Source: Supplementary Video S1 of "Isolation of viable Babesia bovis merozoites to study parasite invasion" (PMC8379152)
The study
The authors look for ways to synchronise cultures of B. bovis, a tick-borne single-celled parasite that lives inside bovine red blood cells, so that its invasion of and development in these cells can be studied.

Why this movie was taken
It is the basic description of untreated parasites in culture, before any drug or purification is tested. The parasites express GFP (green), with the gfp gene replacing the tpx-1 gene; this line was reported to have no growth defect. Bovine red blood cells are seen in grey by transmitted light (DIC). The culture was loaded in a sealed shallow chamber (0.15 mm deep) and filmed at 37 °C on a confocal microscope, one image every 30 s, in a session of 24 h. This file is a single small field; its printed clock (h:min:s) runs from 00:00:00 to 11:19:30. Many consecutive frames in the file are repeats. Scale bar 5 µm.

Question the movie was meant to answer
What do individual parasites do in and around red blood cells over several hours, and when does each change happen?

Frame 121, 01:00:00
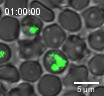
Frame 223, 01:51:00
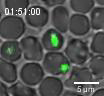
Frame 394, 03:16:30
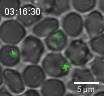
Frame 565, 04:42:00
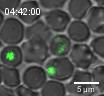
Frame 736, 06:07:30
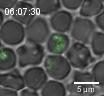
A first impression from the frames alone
New parasites stay compact and at the host margin for hours, often overhanging it. Frames: after the 01:07:30 takeover the parasite stays about 2 µm, compact and mostly on or across the host outline (02:34:30, 04:12, 04:42, 05:10:30) until it loosens near 05:54. Only from about 06:30, when it is a pair, does the signal lie well inside. The second recipient repeats this for almost 2.5 h (09:42, 10:21, 10:30). At 04:51 the overhanging body looks paler than the haemoglobin-filled host. Known from other work: Babesia entry takes about a minute. Inference: early parasites may be held against the membrane or in a haemoglobin-poor bulge, or may stay attached outside far longer than expected. Both recipients show it, but n=2.

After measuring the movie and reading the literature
One newly entered parasite hugged the cell edge
After taking over a red blood cell, one cattle parasite stayed small and mostly beside the cell's edge for about five hours before its two descendants lay deeper in the same cell; a second new parasite began the same way but could be followed reliably for only about 40 minutes.

A merozoite that enters a bovine red cell must settle, grow and divide. Here the central infected cell disappears between 01:06 and 01:07:30 and a neighbour then carries one green parasite. The first reader noted that it stayed compact at the margin, often overhanging it, until it became a pair.

What cannot be settled comes first. There is no z-stack, membrane dye or second movie, so inside versus outside, and any tether, are inferred. One recipient was followed to the pair; the second is reliable for about 40 minutes.

In that one cell the pixels confirm the pattern. With the host outline traced in transmitted light and green masked, the brightest point lies at 0.70 of the host radius from 01:16 to 05:50, and the centroid is beyond half radius in 93% of 141 measurable frames; 42 more could not be measured. It is still at 0.70 as it loosens. Once there is a pair, each body lies at 0.46, and the distance to the outline has grown from 0.80 to 1.36 um. Parasites of two older cells lie at 0.32-0.34. The second recipient gives 0.78, with a poor outline after about 09:30.

Some measurements go against a simple reading. The parasite was central around 02:06-02:21. Only 56% of early peaks are within 0.9 um of the outline. More than 10% of its signal overhangs in 28% of frames. The left cell's single parasite is central for hours, though its age is unknown and the paper calls it non-developing. Paleness does not separate an overhanging from a central parasite, so the haemoglobin-poor bulge is not established.

A parasite just under the membrane fits best. A body outside would sit near 1.3 radii; the median overhang is 23% of its diameter, the host outline bends around it, and it divides in that host. It tends to be dimmer at the centre, where control parasites are brightest, but the effect is weak. Part of the inward shift is geometric, since larger or paired bodies cannot lie as close to an edge.

The nearest work, B. bovis video with dyed host membrane, shows entry and vacuole breakdown within ten minutes (PMC3323635), not hours of position. The source paper plots timing only (Fig 1), where a 5.4 h single stage is among the slowest; its 1 h smears show compact, mostly off-centre parasites without comment (Fig 6b). In B. divergens membrane structures join parasite and host, but in pairs as well (PMC7565898). Marginal Babesia are familiar from smears (established knowledge).

Verdict: a real, modest observation, one complete case, probably submembrane; mechanism untested. Fast z-stacks with a dyed host membrane over many recipients would settle it.

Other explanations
1. Prolonged attachment outside, late or no entry: about 8% for recipient 1, about 25% for recipient 2. For: recipient 2 often straddles or passes its traced outline after 09:30; non-invading B. divergens merozoites can stay stuck outside (PMC6148197). Against, recipient 1: overhang only 23% of diameter, and division within the same host.
2. Projection, parasite above or below a tilted cell: about 10% for recipient 1, 30% as a contributor in recipient 2. Against: marginal parasites in recipient 1 are not dimmer than central ones.
3. Size and geometry: a small body in a larger host can lie nearer the edge. A likely contributor, about 40%. Against it alone: clearance differs within the SAME host (0.80 against 1.36 um) and from controls (1.39-1.49 um). But part of the same-host change is expected, as two bodies share the space.
4. Free wandering, marginal by chance: about 7%. Against: beyond 0.5 R in 93% of 141 frames. For: it changes side several times.
5. Haemoglobin-poor pocket: cannot tell; paleness did not separate it from a central parasite.
6. Tracking or display artefact: about 3%. Outlines checked by eye; some fail, and out-of-focus frame 1087 was dropped.

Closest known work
Nearest: PMC3323635 (passages opened): same species, GFP, live video with dyed host membrane. Shows invasion, a host-derived ring round the parasite, vacuole breakdown within 10 min. Differs: minutes, not hours; no position measured in the passages read.
PMC7565898 (passages opened): B. divergens tomography and video; trophozoite becomes amoeboid, then budding, then a pair; long membrane structures join parasite and host membranes, in trophozoites and in pairs. Differs: species; no margin residence then move inward in the passages read. That pairs also have them speaks against their loss causing the move.
PMC6148197 (passages opened): B. divergens entry 38-126 s; parasite then immobile and round in the vacuole; failed merozoites may stay attached outside.
PMC8379152: source, see above.
Established knowledge, not traced to a paper here: marginal (accole) Babesia, notably B. divergens, are familiar in smears. Left as new: only the timed persistence at the margin, and the later inward position, in one live B. bovis-infected cell.

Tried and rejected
Centroid of all green signal for the pair: biased inward when two bodies are present, so each body was scored separately, which shrinks the contrast from 0.68 against 0.35 to 0.70 against 0.46. Paleness index as a test of a haemoglobin-poor bulge: not specific. Duplicate check: no two successive kept frames are alike, so repeats do not inflate counts. Recipient 2 after 10:30: often absent or between cells, outline unstable, not used. The 10:30 escapee on a neighbouring cell's edge is gone by the next kept frame, so it is no third case. Searches for marginal or membrane-held young Babesia gave no time-resolved report; older smear and electron-microscopy work is poorly covered.

